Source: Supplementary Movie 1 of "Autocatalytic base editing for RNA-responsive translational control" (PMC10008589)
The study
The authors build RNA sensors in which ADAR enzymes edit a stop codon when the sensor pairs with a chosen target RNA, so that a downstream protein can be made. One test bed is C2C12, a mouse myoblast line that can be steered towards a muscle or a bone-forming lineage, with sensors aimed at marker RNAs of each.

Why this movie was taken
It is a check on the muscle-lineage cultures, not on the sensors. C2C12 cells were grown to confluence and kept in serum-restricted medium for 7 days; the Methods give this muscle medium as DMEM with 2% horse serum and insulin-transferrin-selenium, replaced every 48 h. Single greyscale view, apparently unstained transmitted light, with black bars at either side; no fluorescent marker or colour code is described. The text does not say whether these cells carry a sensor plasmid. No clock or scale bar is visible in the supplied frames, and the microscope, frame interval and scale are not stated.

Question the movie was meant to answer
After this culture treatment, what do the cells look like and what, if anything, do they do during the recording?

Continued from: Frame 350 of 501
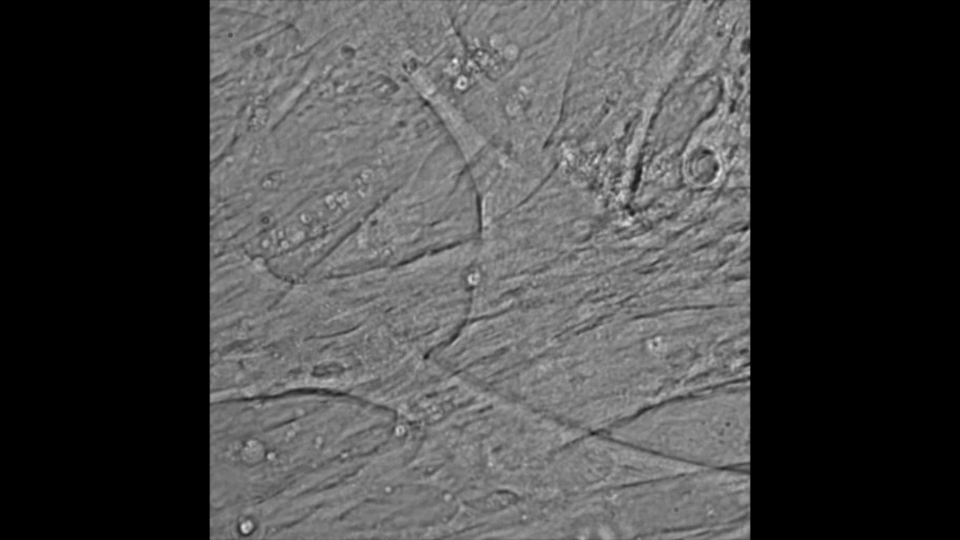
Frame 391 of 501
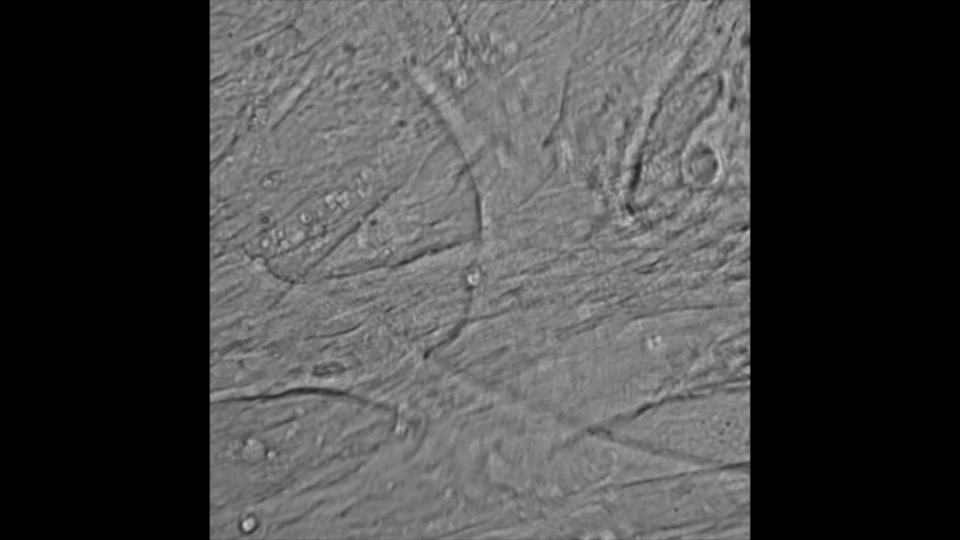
The muscle-like cells complete their longest rest, then begin a seventh twitch at frame 391. Through 390 the straight tip, round inclusion, granular mass and curved central border hold still apart from a creep of less than 1 µm away from the pull, consistent with low resting calcium and slow viscous settling. At 391 the granular mass, upper vesicle cluster and lower sheet smear while the row of vesicles stays crisp, the pattern that came just before the second and sixth pulls. A bright round body on the lower sheet has shifted about 1.7 µm and the round inclusion about 0.7 µm in the usual pull direction, so this is contraction onset although the tip has not yet kinked.

This gap is 100 frames, after 29, 17, 25, 27 and 68 for the preceding ones. That sequence now favours overall slowing over the irregular timing I preferred earlier, although it is not a steady progression. Slower pacemaker-like depolarisation or slower calcium-store refilling could cause it; whether force is preserved awaits the full pull.

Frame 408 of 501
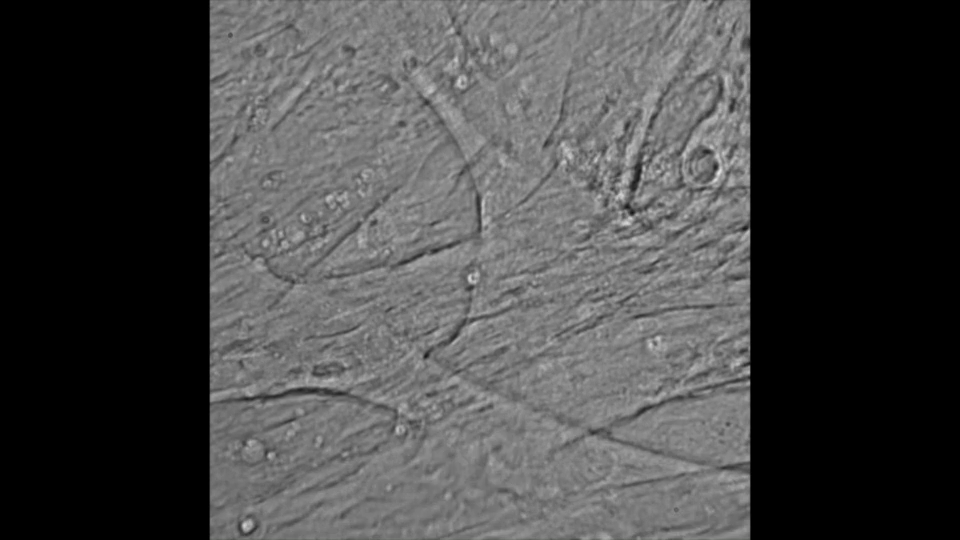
The muscle-like cells carry out the seventh twitch, return near rest by frame 402, and are just starting an eighth at 408. By 394 the thick structure's tip is sharply kinked, and the granular mass, round inclusion and curved central border have been pulled in the usual direction. The pull is easing by 397, the tip is almost straight by 399, and little moves from 402 to 407, fitting calcium re-uptake and elastic recoil.

After a rest of 100 frames, the pull matches earlier ones in reach to within about 2% and in timing. Each firing therefore probably still triggers a near-maximal calcium release, and the long pause reflects a delayed trigger rather than failing contractile machinery, though force is not measured.

At 408 the upper vesicle cluster and lower sheet soften, and the bright round body on the lower sheet shifts about 0.7 µm in the pull direction, so an eighth contraction is probably beginning. If so, it comes only 17 frames after the seventh, which argues against steady slowing.

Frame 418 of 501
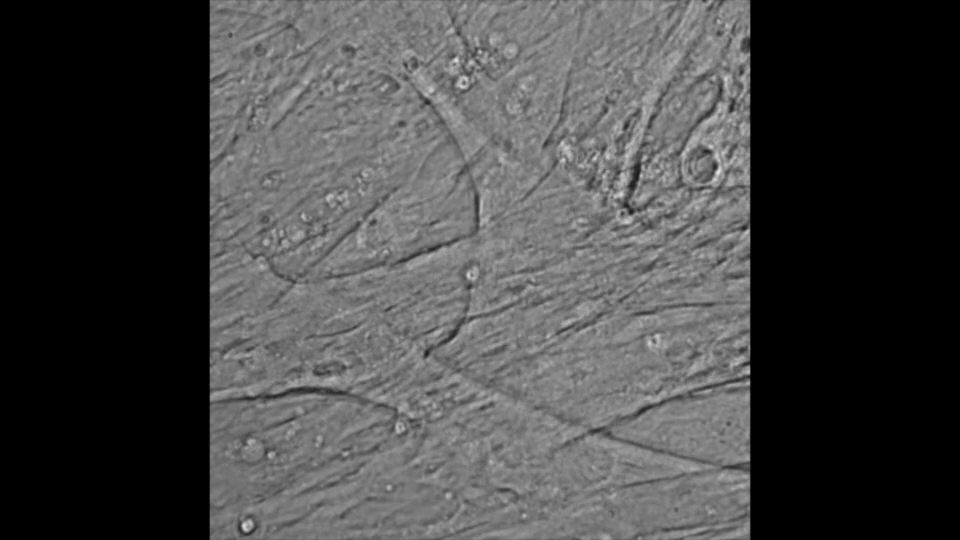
The muscle-like cells run through the eighth twitch and are nearly relaxed by frame 418. By 410 the thick structure's tip is already sharply kinked, and the granular mass, round inclusion and curved central border have been pulled in the usual direction, confirming that contraction began at 408. Tension holds through 413 and eases at 415–416. By 418 the tip is almost straight, but the border and the small vesicle below it remain slightly short of rest.

This pull came only 17 frames after the seventh, matching the shortest earlier gap, so my reading of overall slowing now looks wrong; irregular firing or bursts separated by pauses fits better. Its reach is within about 2% of that of twitches after long rests, so calcium stores probably recover enough within 17 frames. Slow store refilling is therefore an unlikely cause of the long pauses, and variable membrane excitability is more plausible, though voltage and calcium are unmeasured.

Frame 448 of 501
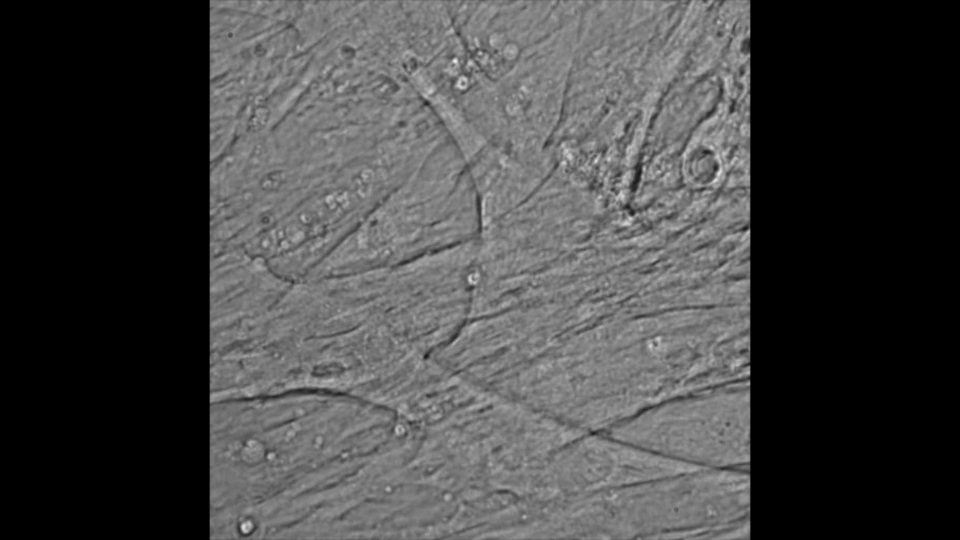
The muscle-like cells finish recoiling from the eighth twitch and then rest. Between frames 418 and about 428 the curved central border and the small vesicle below it slide the last short distance away from the pull. The fine cell edge running from the granular mass to that border becomes continuous again, as it did after the fifth and sixth twitches. This slow tail is probably viscous settling of the sheet and its attachments after most myosin has let go.

From about 433 to 448 the borders, straight tip and round inclusion hold still, so two closely spaced contractions left no visible residual shortening. That fits effective calcium clearance between firings, though calcium is not measured.

About 39 frames have passed since the eighth onset, and a full-sized twitch would probably have been caught. The short gap before it was therefore not the start of sustained rapid firing, which favours irregular excitation over regular bursts, although a burst of only two remains possible.

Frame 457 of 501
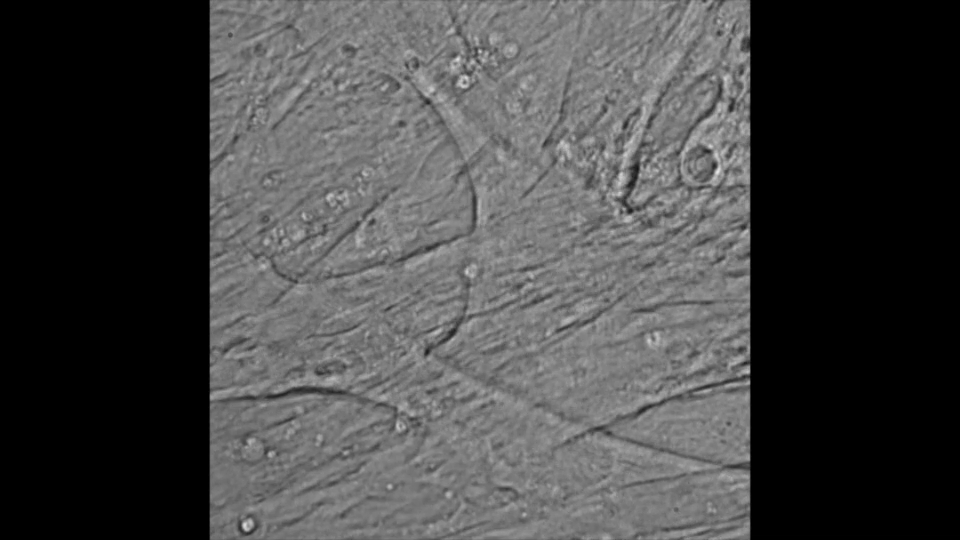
The muscle-like cells fire a ninth twitch and are mostly relaxed by frame 457. At 449 the granular mass and lower sheet smear while the row of vesicles stays crisp. By 451 the thick structure's tip is sharply kinked, and the round inclusion and curved central border have been pulled in the usual direction. Tension holds through about 454 and eases at 455. By 457 only the end of the tip is bent, but the border and small vesicle remain short of rest, as expected while myosin lets go and the sheet settles.

This onset comes about 40 frames after the eighth, between the short and long gaps seen before. That further weakens both steady slowing and a tidy burst-and-pause pattern, and favours irregular spontaneous excitation. The pull keeps much the same reach and shape, which still fits a near all-or-none trigger in one source. The smear has again come just before a pull, so it probably marks contraction onset, perhaps exaggerated by compression.

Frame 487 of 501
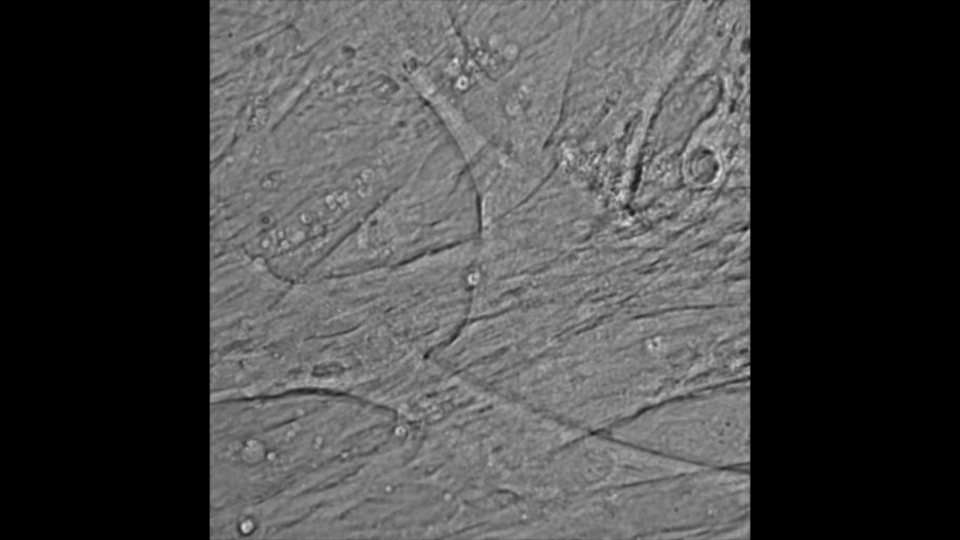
The muscle-like cells finish recoiling from the ninth twitch quickly, then rest. By frame 462 the thick structure's tip has largely straightened, and the curved central border and the small vesicle below it have slid away from the pull. The vesicle's outline is crisp again, and the fine cell edge from the granular mass is continuous, as expected once the sheet flattens. Any further settling is slight and over by about 467. This probably reflects calcium re-uptake and myosin release, with the attached neighbours springing back passively.

From 467 to 487 these structures hold still, with no sign of lasting shortening or detachment after nine twitches and no weak twitch in between. About 38 frames have passed since the ninth onset. A pause this long is within the 17-to-100-frame range of earlier gaps, so it fits irregular spontaneous firing but does not reveal what sets the timing.

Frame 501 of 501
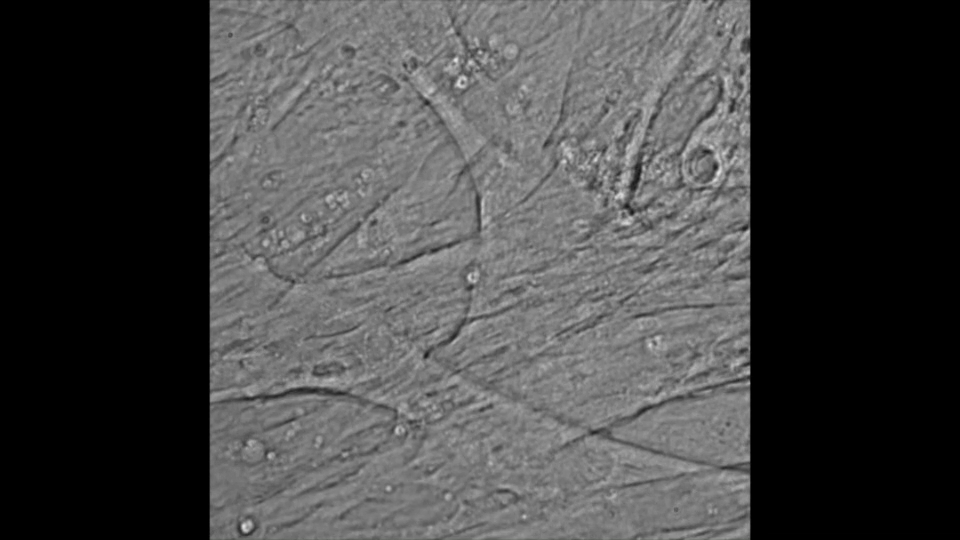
The muscle-like cells fire a tenth twitch and are almost relaxed when the recording ends. At frame 487 they are still at rest, and by 488 the pull has begun. By 489 the thick structure's tip is sharply kinked, and the granular mass, round inclusion and curved central border have been pulled in the usual direction. Tension holds through 492 and is easing by 494, and the tip is nearly straight by 496. At 501 the small vesicle below the border is crisp again but slightly short of rest, as expected before the last slow settling. The row of vesicles is again carried 4–5 µm and returns.

The gap is 39 frames, close to the 41 before. That hints at a steadier rhythm, but two similar intervals do not outweigh the earlier 17-to-100-frame spread.

Ten rapid, reversible twitches of nearly equal reach strongly suggest that this culture contains working, spontaneously excitable muscle cells, probably towing attached neighbours. Fusion, sarcomeres, calcium and the contracting source itself remain unresolved.

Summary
After a week of serum restriction, this C2C12 culture works as a mechanically linked sheet containing spontaneously contractile, muscle-like cells. In skeletal muscle, depolarisation releases stored calcium, myosin pulls on actin, and relaxation follows calcium re-uptake; here only the movement is seen. The cells rest in frames 103–124, then twitch ten times, with onsets at 125, 154, 171, 196, 223, 291, 391, 408, 449 and 488. Gaps range from 17 to 100 frames; real times are unknown.

Each twitch peaks about three frames after onset, holds briefly, and mostly relaxes within about ten, with a short settling tail. If the title card's 300 µm is the width of the field, the sheet by the granular mass moves about 15 µm, the central border 12, the round inclusion 9 and the row of vesicles 4–5, while the tissue farthest from the mass moves 1 µm or less. Neighbours are probably towed through attachments. Resting positions stay within about 0.5 µm throughout, and are almost restored at 501, so the cells neither migrate, detach nor stay shortened.

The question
The movie answers what the cells do clearly, but what they look like only partly. The treated cells form a crowded, overlapping sheet of elongated, aligned cells with vesicles, and some contract repeatedly without described stimulation. C2C12 myotubes seldom contract strongly on their own in ordinary culture (PMC4650824), so this is informative. The best evidence is the full cycles at 125–137, 154–163 and 171–182, and later pulls at 196–207, 223–235, 291–303, 391–402, 408–420, 449–462 and 488–501, set against rest at 103, 282 and 350. Speed, reversibility and repetition strongly support functional muscle differentiation. Multinucleation, striations and the shortening cell itself are not resolved, one field cannot show how much of the culture differentiated, and the movie says nothing about the RNA sensors.

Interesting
1. *Irregular timing, constant reach.* Peak displacement agrees to within about 2% across all ten twitches, after rests of 17 or 100 frames, so an all-or-none electrical trigger with variable excitability is plausible. Rat myotubes cultured without neurons fire spontaneous action potentials (PMC5095645). Confidence is fairly high for the constancy, moderate for the trigger. Calcium and voltage imaging, with sodium-channel or ryanodine-receptor block, would test it.

2. *The cell with the row of vesicles is narrowed.* Its vesicles are carried without visible change in spacing, while its lower corner and the central border move toward each other, shortening the span between them by about a tenth in every twitch. Its corner also starts moving and relaxes a frame or so later than the inclusion, which suggests transmitted force, but its own contraction or overlapping layers are not excluded. Confidence is low on the cause. Traction-force microscopy and focal stacks with α-actinin staining would locate the source.

3. *Passive buckling.* The thick structure's tip kinks and straightens every time. Its upper end moves only a few micrometres, and the sheet moves farther on one side of its tip than the other, so it is compressed and sheared. The tissue from the upper field margin down to the mass shortens by about a sixth, making it the likeliest site of active contraction. Confidence is moderate, since the structure's own shortening could contribute. Laser-cutting its attachments while imaging calcium would separate active from towed cells.

